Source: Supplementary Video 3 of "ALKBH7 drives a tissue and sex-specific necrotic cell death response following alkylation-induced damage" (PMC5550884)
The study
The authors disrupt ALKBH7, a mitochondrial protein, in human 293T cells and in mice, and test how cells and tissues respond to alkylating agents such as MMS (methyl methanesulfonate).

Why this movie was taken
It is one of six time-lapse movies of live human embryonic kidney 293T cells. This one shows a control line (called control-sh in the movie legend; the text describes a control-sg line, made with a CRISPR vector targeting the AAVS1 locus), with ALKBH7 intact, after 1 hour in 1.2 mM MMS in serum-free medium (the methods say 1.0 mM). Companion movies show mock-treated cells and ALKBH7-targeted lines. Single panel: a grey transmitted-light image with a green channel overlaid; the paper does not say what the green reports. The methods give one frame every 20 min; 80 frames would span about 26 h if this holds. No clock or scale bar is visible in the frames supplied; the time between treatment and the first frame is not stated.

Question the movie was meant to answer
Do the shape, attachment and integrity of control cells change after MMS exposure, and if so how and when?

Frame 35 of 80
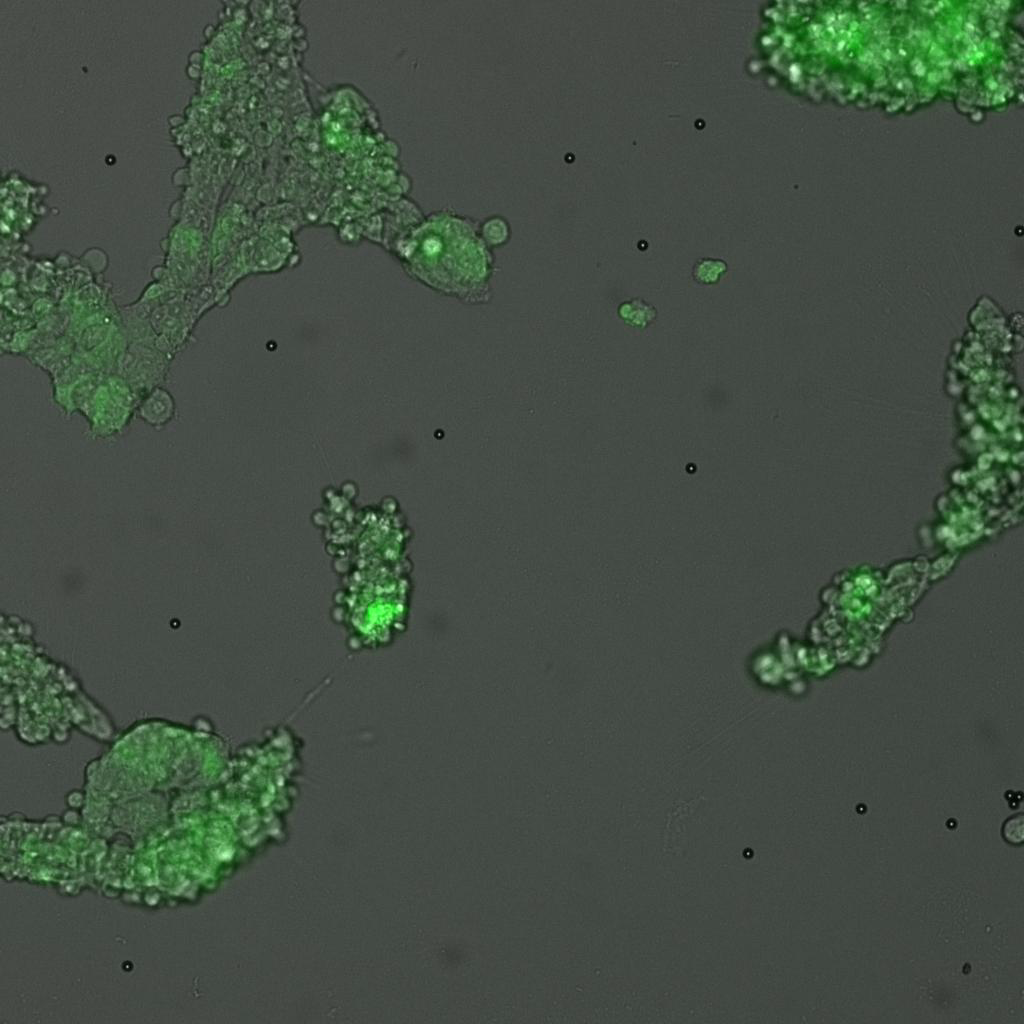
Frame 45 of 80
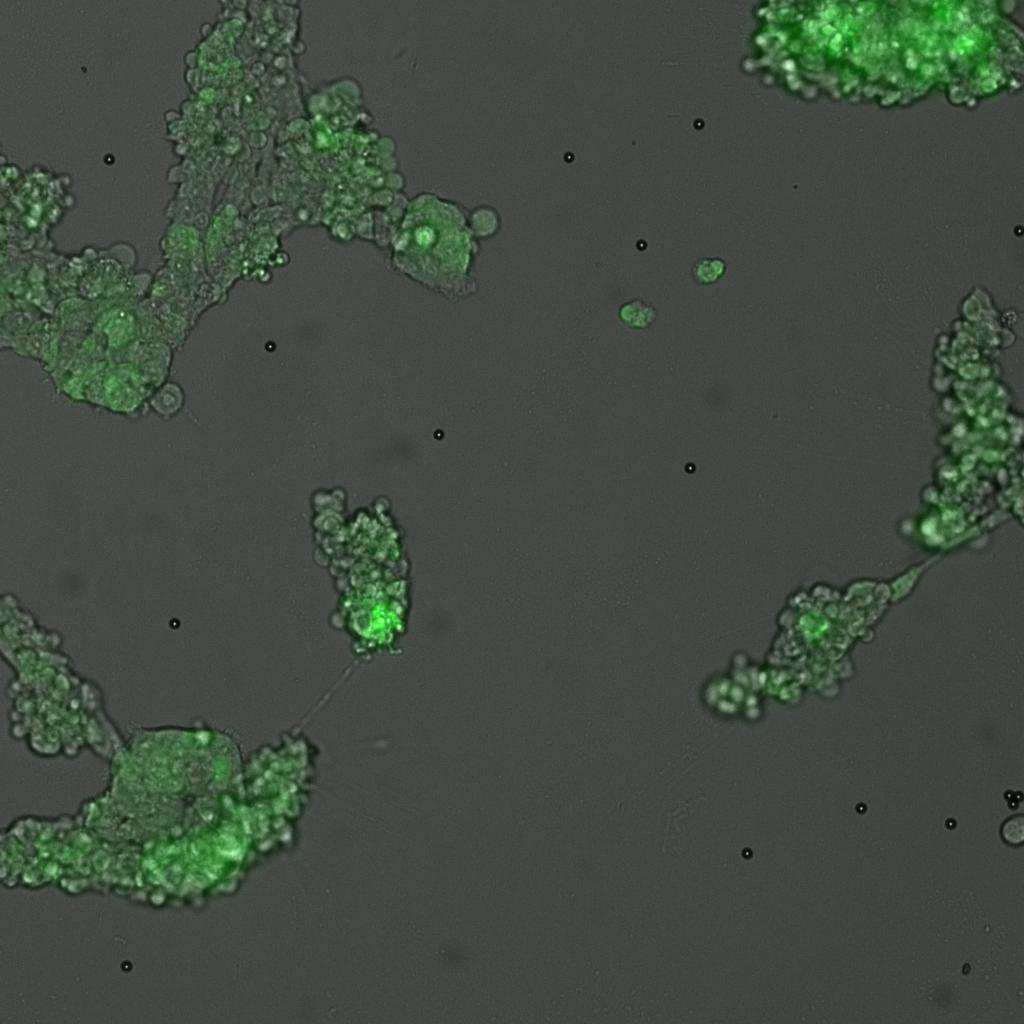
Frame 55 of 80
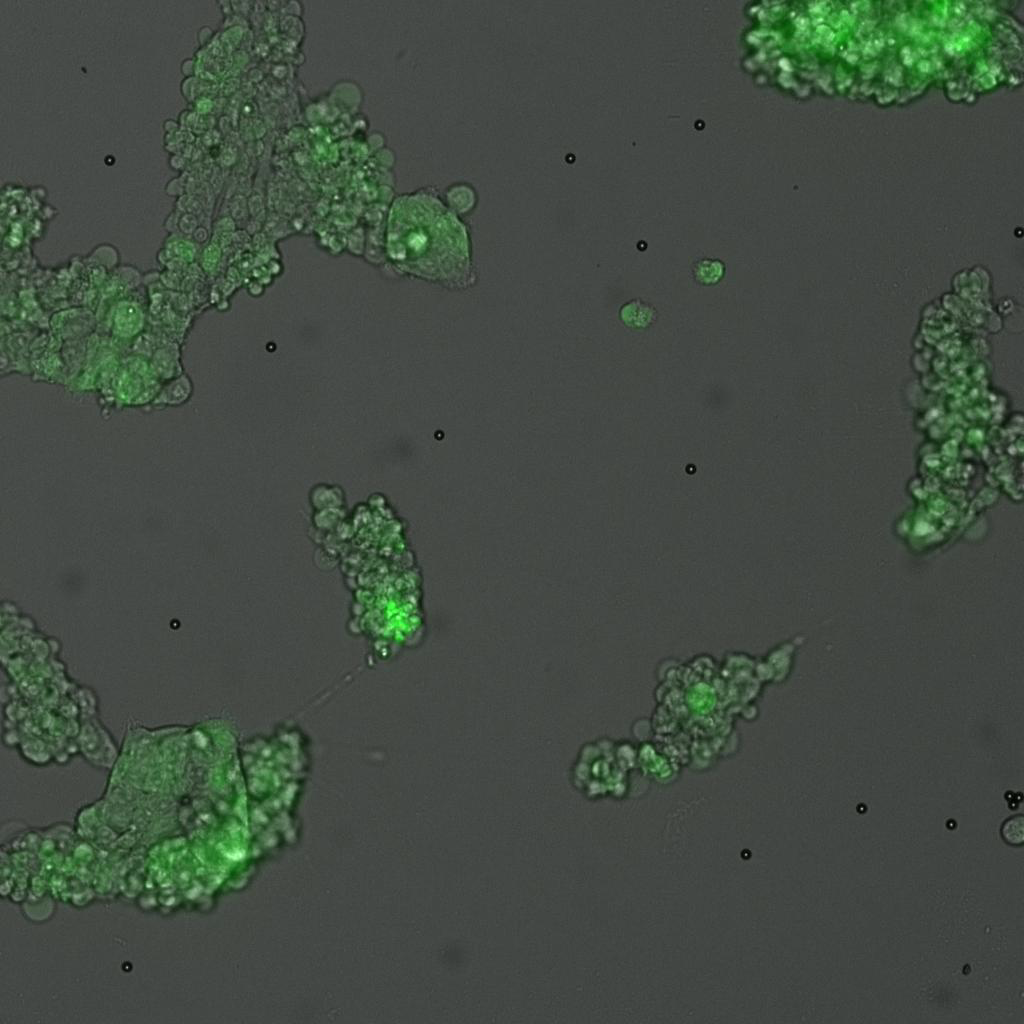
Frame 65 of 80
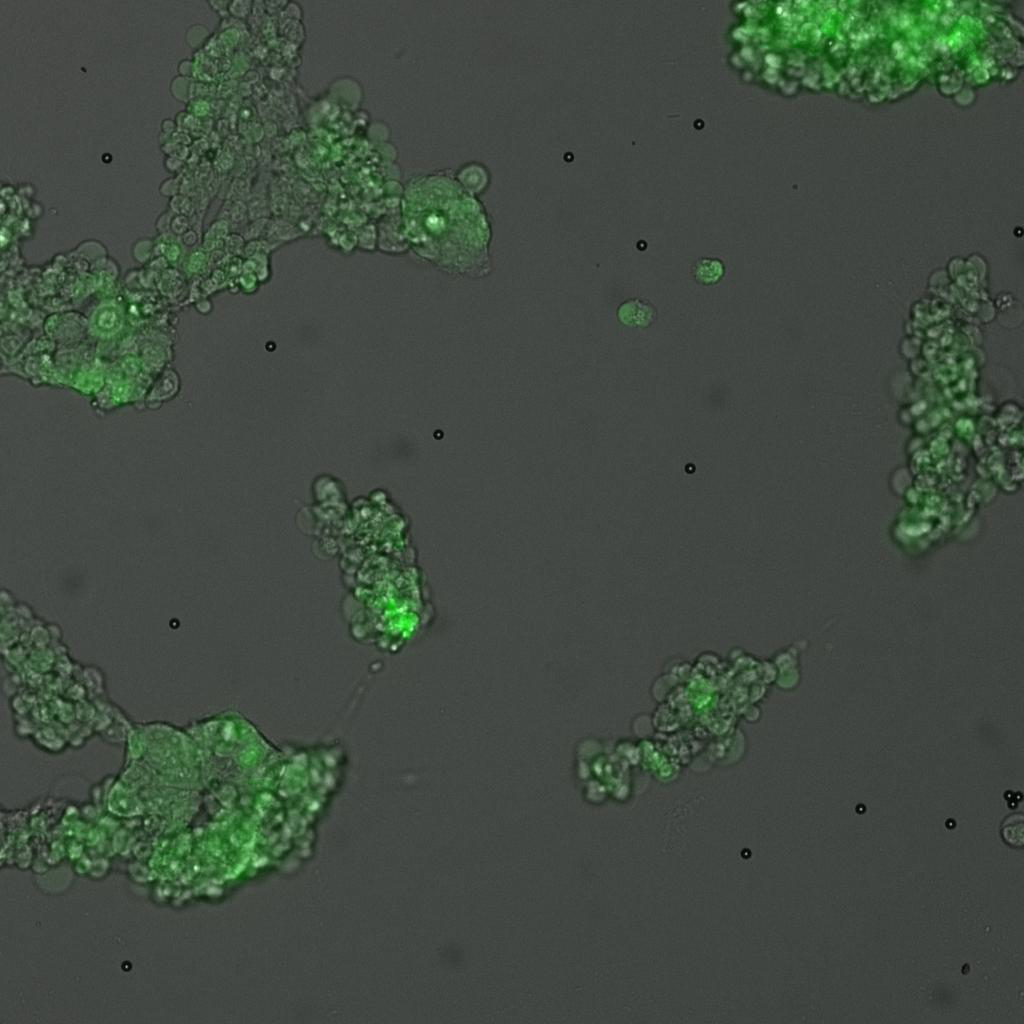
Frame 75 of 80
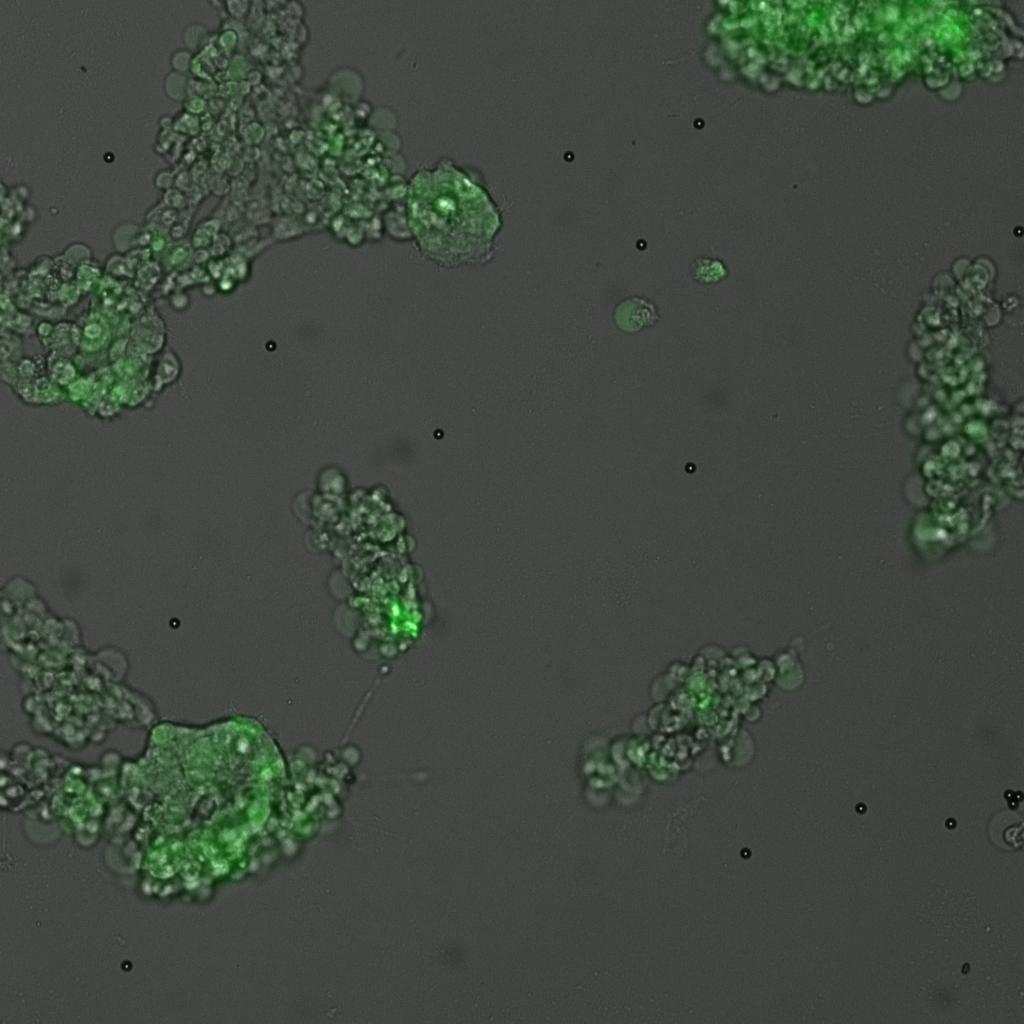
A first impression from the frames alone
Unblebbed dome cells push their margin outward late, passing a rim bleb and overlapping blebbed neighbours. The notes read the dome's late changes as tension between anchors. The close-ups also suggest advance: a round bleb that sits on the outer rim through about frames 14 to 39 lies inside the outline from about frame 41, a thin clear veil extends beyond the granular cytoplasm around frames 41 to 50, and by about 55 the smooth margin overlaps the blebbed arm. The dome does not narrow and may widen slightly. The side cell of the upper-left island similarly came to cover its own round body. If this is active spreading, these cells retain actin assembly and ATP more than half a day into the movie, which argues against the idea that they are smooth because they lack energy to bleb. They could be a resistant or recovering minority within an ALKBH7-intact population. Passive flattening or one very broad bleb are alternatives.

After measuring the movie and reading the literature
One smooth cell patch pushes outward after poisoning
After a DNA-damaging drug turned most control cells into clusters of bubbles, the edge of one smooth patch (one place in one movie) crept outward as a thin, spiky veil past a round body on its rim, which looks like the spreading of living cells but was not tested with any marker of life.

Most control 293T cells in this movie shrink and become clusters of blebs after MMS, but one dome of cells in the lower-left island stays smooth. The first reader thought its margin advances late. Because the whole island shifts, I asked whether the edge moves relative to the cells themselves.

It does, in one sector of one dome. A bright round body on the upper-right rim lay 5-8 px from the outline in frames 39-42 and 26-28 px in 57-59, while the body moved about 4-5 px and a substrate speck about 1 px. A second landmark, inside the dome, gives a gain of about 12 px. Independent tracking gives 13-15 px from frames 43-46 to 56-59. By that method 17 of 18 other margins in three MMS-treated control movies gained 5 px or less, but one blebbed margin gained 11.9 px. Size alone is therefore not proof; the thin, ragged, spiky veil, like mock-cell margins, carries the rest. The gain partly reverses after frame 60, when the island moves as a block. The body is clearly inside from about frame 48, later than stated.

A straight border also crosses the blebbed arm by frames 54-58 with blebbed material on both sides. Overlap is likely, but order in depth cannot be read. The second example fails: the upper-left side cell withdraws in the field and barely gains relative to its interior.

Neither of the two other MMS-treated control movies repeats it: 0 of 10 measured margins gained more than 5 px. One has a smooth island that ends with a broad clear bleb, a useful contrast. Mock and ALKBH7-targeted cells spread freely.

The best reading is active protrusion by living survivors, about 65%. Passive flattening is the main rival. Such protrusion normally needs actin assembly and energy (established knowledge), so lack of energy is a less likely reason for this dome being smooth. But nothing here measures ATP, actin, adhesion or membrane integrity, and resistance, recovery and ALKBH7 level are untested.

The paper mentions only necrotic death in the videos, but its Figure 1d shows roughly 30% of control cells viable at a similar dose, so survivors are expected. Live cells protruding toward dying neighbours are known from epithelial extrusion. Searches found no description of survivors re-spreading after alkylation necrosis, but the authors' earlier paper was not available. This is a modest single-site observation, a new case of a known kind.

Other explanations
1. Passive flattening or elastic unloading as blebbed neighbours pull or let go: 18%. For: the island is under changing tension and later translates with the arm; the seam is straight as if taut. Against: the advance precedes most of that translation and has a ragged, spiky veil.
2. One broad bleb or swelling: 8%. For: Video 2's smooth island grows a clear convex cap from about frame 66, and the blebbed centre island's left side gains 11.9 px. Against: here the edge is thin, irregular and spiky and partly withdraws.
3. Rigid rotation or stage drift: 4% for frames 43-59, because the ring and specks are still; it is the main cause after about 60.
4. Focus or display revealing an old lamella: 5%. Against: specks stay sharp apart from a few defocused frames (69, 73, 79, 80) and the change is progressive.

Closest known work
Nearest opened: PMC5550884 (source): same movie; reports partial survival of control cells by propidium iodide. Left as new: the shape behaviour of one smooth patch.
PMC7810754 (passages read): MDCK neighbours extend lamellipodia under laser-killed apoptotic cells during extrusion; same general kind, but apoptosis in an intact monolayer. Here death is necrotic and the clearest advance is into free space.
PMC3889832 (passages read): MNNG and MMS deplete NAD+ within 2 h and ATP within 4 h in L929 cells, without apoptotic blebbing; same agent class, different cells and dose; no survivor motility in the passages read.
PMC7442491 (listing only): ALKBH7 and glyoxal metabolism in necrosis; no cell-shape finding in the abstract seen.
The authors' earlier 293T paper (reference 28) was not found in the searches and not read.

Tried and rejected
Automatic foreground gain and loss masks flooded the background and failed on movies with obvious spreading, so they are not used. The first outline-depth mask failed and one tracking script crashed. Radial profiles were noisy toward the arm. Lab-frame lines were not specific, since blebbed margins also move outward there (arm tip; centre island lower 2 to 18 px, frames 42-54; Video 5 lower-right), so a landmark-relative comparison was added. In a check, two of 20 comparison sites gave no value, and several textured sites tracked poorly (minimum match 0.38-0.5). A check worked on mock Video 1 (edge 7 px at frame 60 to 51 at 76), but Video 6 margins were too faint, so that control is visual only. Rotation as the full explanation was rejected for frames 43-59, accepted after 60. The side cell as a second example was rejected.

